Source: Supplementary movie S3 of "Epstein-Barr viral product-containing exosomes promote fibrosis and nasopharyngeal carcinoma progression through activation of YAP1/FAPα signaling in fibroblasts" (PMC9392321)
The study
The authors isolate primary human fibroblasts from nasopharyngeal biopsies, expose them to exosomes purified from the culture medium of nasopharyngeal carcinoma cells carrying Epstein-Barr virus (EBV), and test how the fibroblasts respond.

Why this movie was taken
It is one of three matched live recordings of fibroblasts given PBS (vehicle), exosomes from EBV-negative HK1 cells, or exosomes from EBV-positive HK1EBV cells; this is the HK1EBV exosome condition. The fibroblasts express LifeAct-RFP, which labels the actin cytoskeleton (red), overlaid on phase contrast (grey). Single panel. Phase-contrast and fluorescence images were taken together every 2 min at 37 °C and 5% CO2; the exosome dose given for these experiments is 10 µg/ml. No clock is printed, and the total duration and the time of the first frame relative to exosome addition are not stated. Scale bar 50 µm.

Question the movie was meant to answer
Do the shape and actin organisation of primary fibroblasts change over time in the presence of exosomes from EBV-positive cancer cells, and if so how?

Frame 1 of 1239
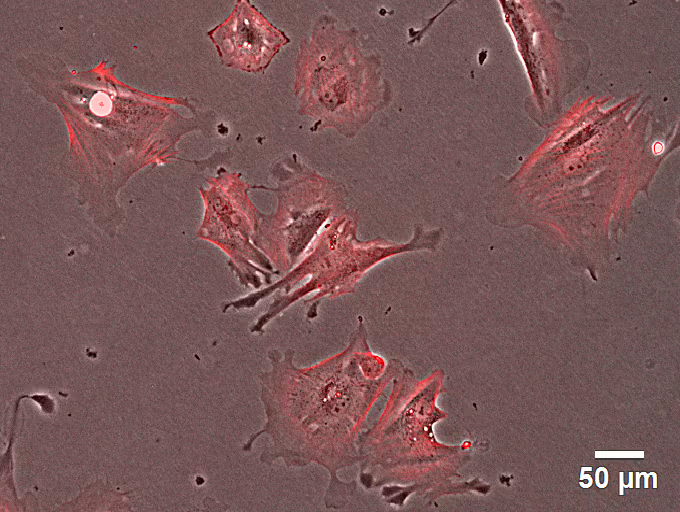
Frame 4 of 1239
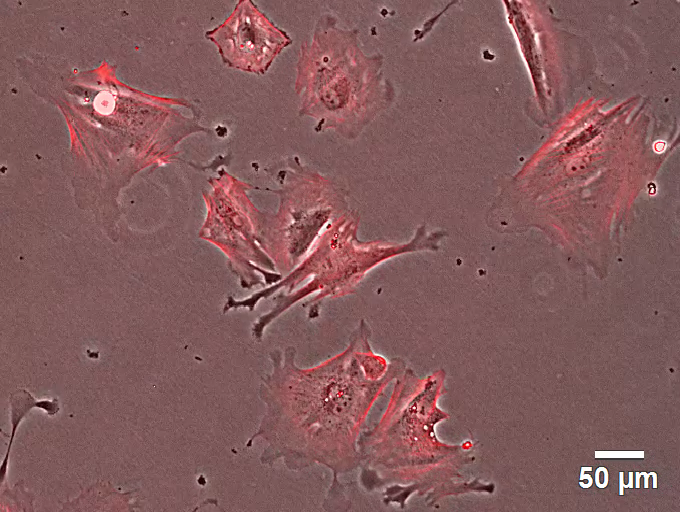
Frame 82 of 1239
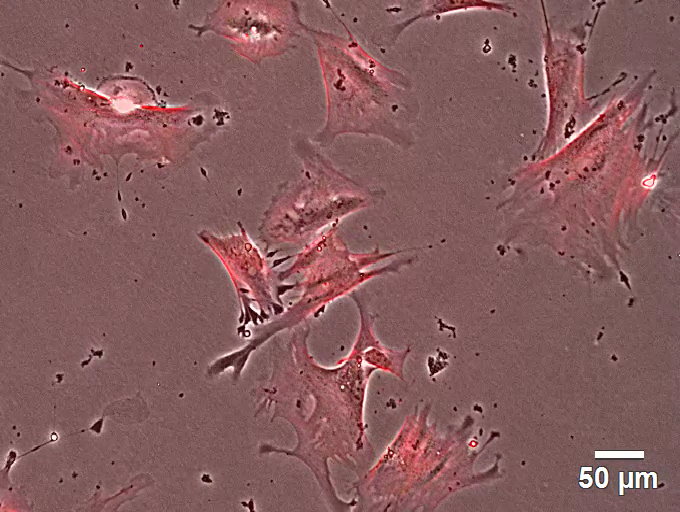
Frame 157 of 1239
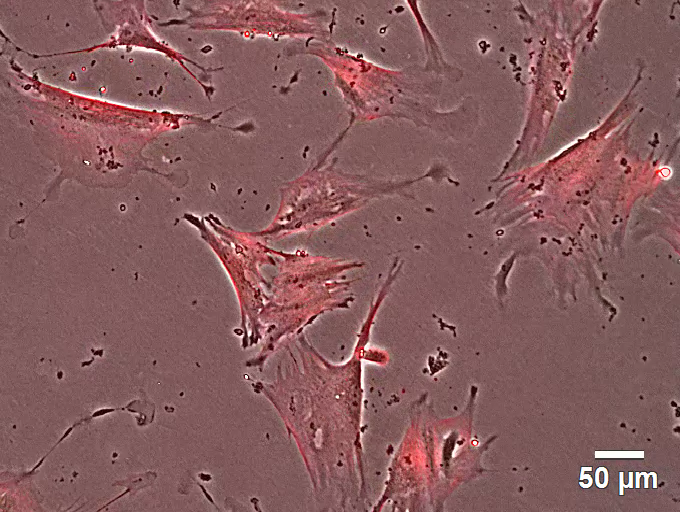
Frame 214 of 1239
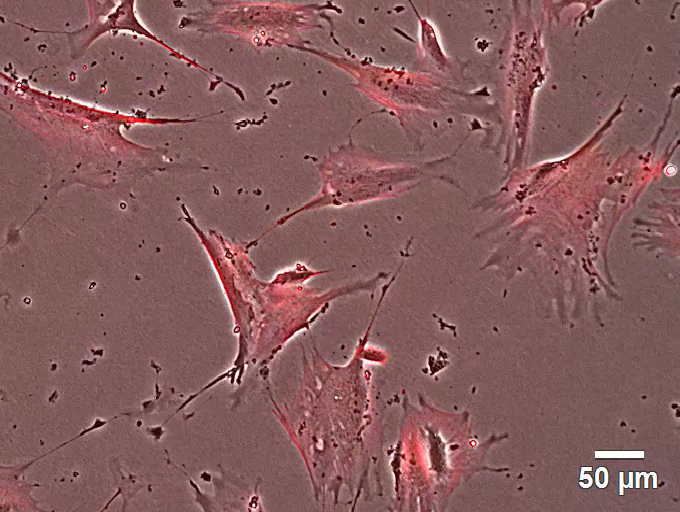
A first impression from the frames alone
A LifeAct-rimmed body holds one position for about 10 h, then flattens and merges into the broad cell. Seen: at frames 1-4 a closed LifeAct rim surrounds a granular area at the cell's upper corner. By frames 106-157 it is a dense, refractile oval overhanging the cell's straight border. It stays almost fixed on the substrate from about frame 71 to 389 while the surrounding lamella withdraws and regrows. It becomes a cap (389-433), then a triangular LifeAct patch (495-538), and disperses by about 598-671. Known: circular dorsal ruffles usually last minutes to about an hour, far less than this. Inference: it could be a small overlapping cell or cytoplast being flattened or absorbed, a cell-in-cell event, or the broad cell's own nucleus tilted up at a tensed edge. The nucleus idea is live because nucleolus-like spots are visible within the flattened cell at about frames 813-954.

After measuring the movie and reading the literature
Fibroblast overruns an actin-rich body stuck in place
One small actin-bright body stuck to the dish stayed in place for about a day while one fibroblast spread over it and it broke up; dark specks were later uncovered on that spot, so it was probably not simply absorbed, though this is not proven.

What cannot be tested comes first: there is no nuclear, membrane or death marker, no depth, and the body is already present in frame 1. This is one body under one cell in one of three fields.

The observation itself is real. A LifeAct-rimmed body about 25 um across becomes a dense, refractile block at the edge of a broad fibroblast. It was followed in 149 of 149 kept frames from 100 to 545, and its mean centroid stayed within about 7 px from frame 200 onward, while nearby debris was as still. From about frame 349 the fibroblast spreads over it; it flattens, turns triangular and breaks up at about 550-610. The bright pieces do not travel with the cell. They fade on the spot at about frame 800, some 26-27 h into the film at the nominal frame interval, not 10 h.

The reported ending, merging into the cell, is doubtful but not excluded. When the cell leaves, three dark deposits are uncovered there, three of only four of that size in the cell-free field. Tested one by one against random positions inside the cell, two of three coincide with the bright pieces (98.5-99.7 percentile at frames 745-800). The third does not (77.8-81.3), and a granule cluster carried by the cell comes to rest there, so it may not belong to the body at all. The deposits become recognisable in phase only after about frame 955. That any deposit is the body's residue is therefore an inference.

The own-nucleus idea is rejected for frames 319-850: a nucleolus tracked over that span lies well away from the body and later glides past it. Absorption and a pinched lobe of the same cell remain open at lower odds.

The best reading, about 60%, is an anchored fibroblast remnant that was overrun. One positive control in the same field, a severed tail, stays as a fixed LifeAct-positive scrap for the rest of the film. Neither control movie shows the event, but one field each cannot link it to exosomes. In the PBS movie a loose object is instead carried off.

The source paper uses these movies for overall shape only; Figs 4 and 5 do not show it. The nearest paper, PMC12528690, already describes anchored actin-rich footprints of dying cells, fibroblasts included. What is left is one filmed encounter of a fibroblast with such a body: a new case of a known kind, of modest interest.

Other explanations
(a) The broad cell's own nucleus: rejected for frames 319-850, where a comma-shaped nucleolus was tracked backward from (395,330) to (362,409), correlation at least 0.73, about 50 px from the body, with an oval nucleus seen around it at about 880-970; 2%. (b) Absorption, fusion or cell-in-cell: FOR, the body stops being distinct, one deposit may be cell-borne, and LifeAct is lost under the cell; AGAINST, bright pieces do not travel with the cell and 2 of 3 deposits match them; 15%. (c) Pinched lobe, fold or long-lived adhesion patch of the same cell: FOR, constant contact and unseen origin; AGAINST, own rim, halo on both sides at 241-301, independence from cell movement; 18%. (d) Circular dorsal ruffle: a dense static body for over 25 h argues against; 1%. (e) Display or drift artefact: seen in both channels, debris static; 2%. Remainder: something else, such as debris. Contrast, n = 1: in the PBS movie a phase-bright, non-LifeAct object is picked up and carried off by a fibroblast.

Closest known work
Nearest opened: PMC12528690 (passages). Apoptotic cells, including mouse embryonic fibroblasts, leave an F-actin-rich membrane footprint tightly anchored to the substrate that forms vesicles and can be taken up by macrophages. Same: anchored actin-rich remnant met by another cell. Differs: here one block about 33 um long, no death filmed, the visitor is a fibroblast, deposits remain. PMC10431708 (passages): fibroblast tracks anchored and stable for days; differ by lacking filamentous actin and being thin tubules. Openings of abstracts only: PMC5712531 (fibroblasts known to engulf apoptotic cells), PMC11473597 (migrasomes), PMC5505699 (entosis), PMC4552846 (cut anucleate fragments). Left as new: only the one filmed sequence of a fibroblast overrunning such a body; no mechanism.

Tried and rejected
Claim that all three deposits are the body's pieces: narrowed to 2 of 3 after the per-deposit random-position test and cluster tracking. The earlier pooled shift test (98.2 percentile at 745-780, best shift (-1,2)) hid that failure, and was uninformative at frames 1-30 (49.6) and weaker at 850-900 (90.0). Low-threshold segmentation merged body and cell at frames 19-200 and after 550. Debris template matching was poor before 61 and after about 511. Search for a nucleus inside the body: inconclusive. Cannot be run: membrane continuity, nuclear count, death marker, treatment effect. Trackers with adaptive templates fell to 0.60 (cluster) and 0.73 (granule column), so those paths are approximate.

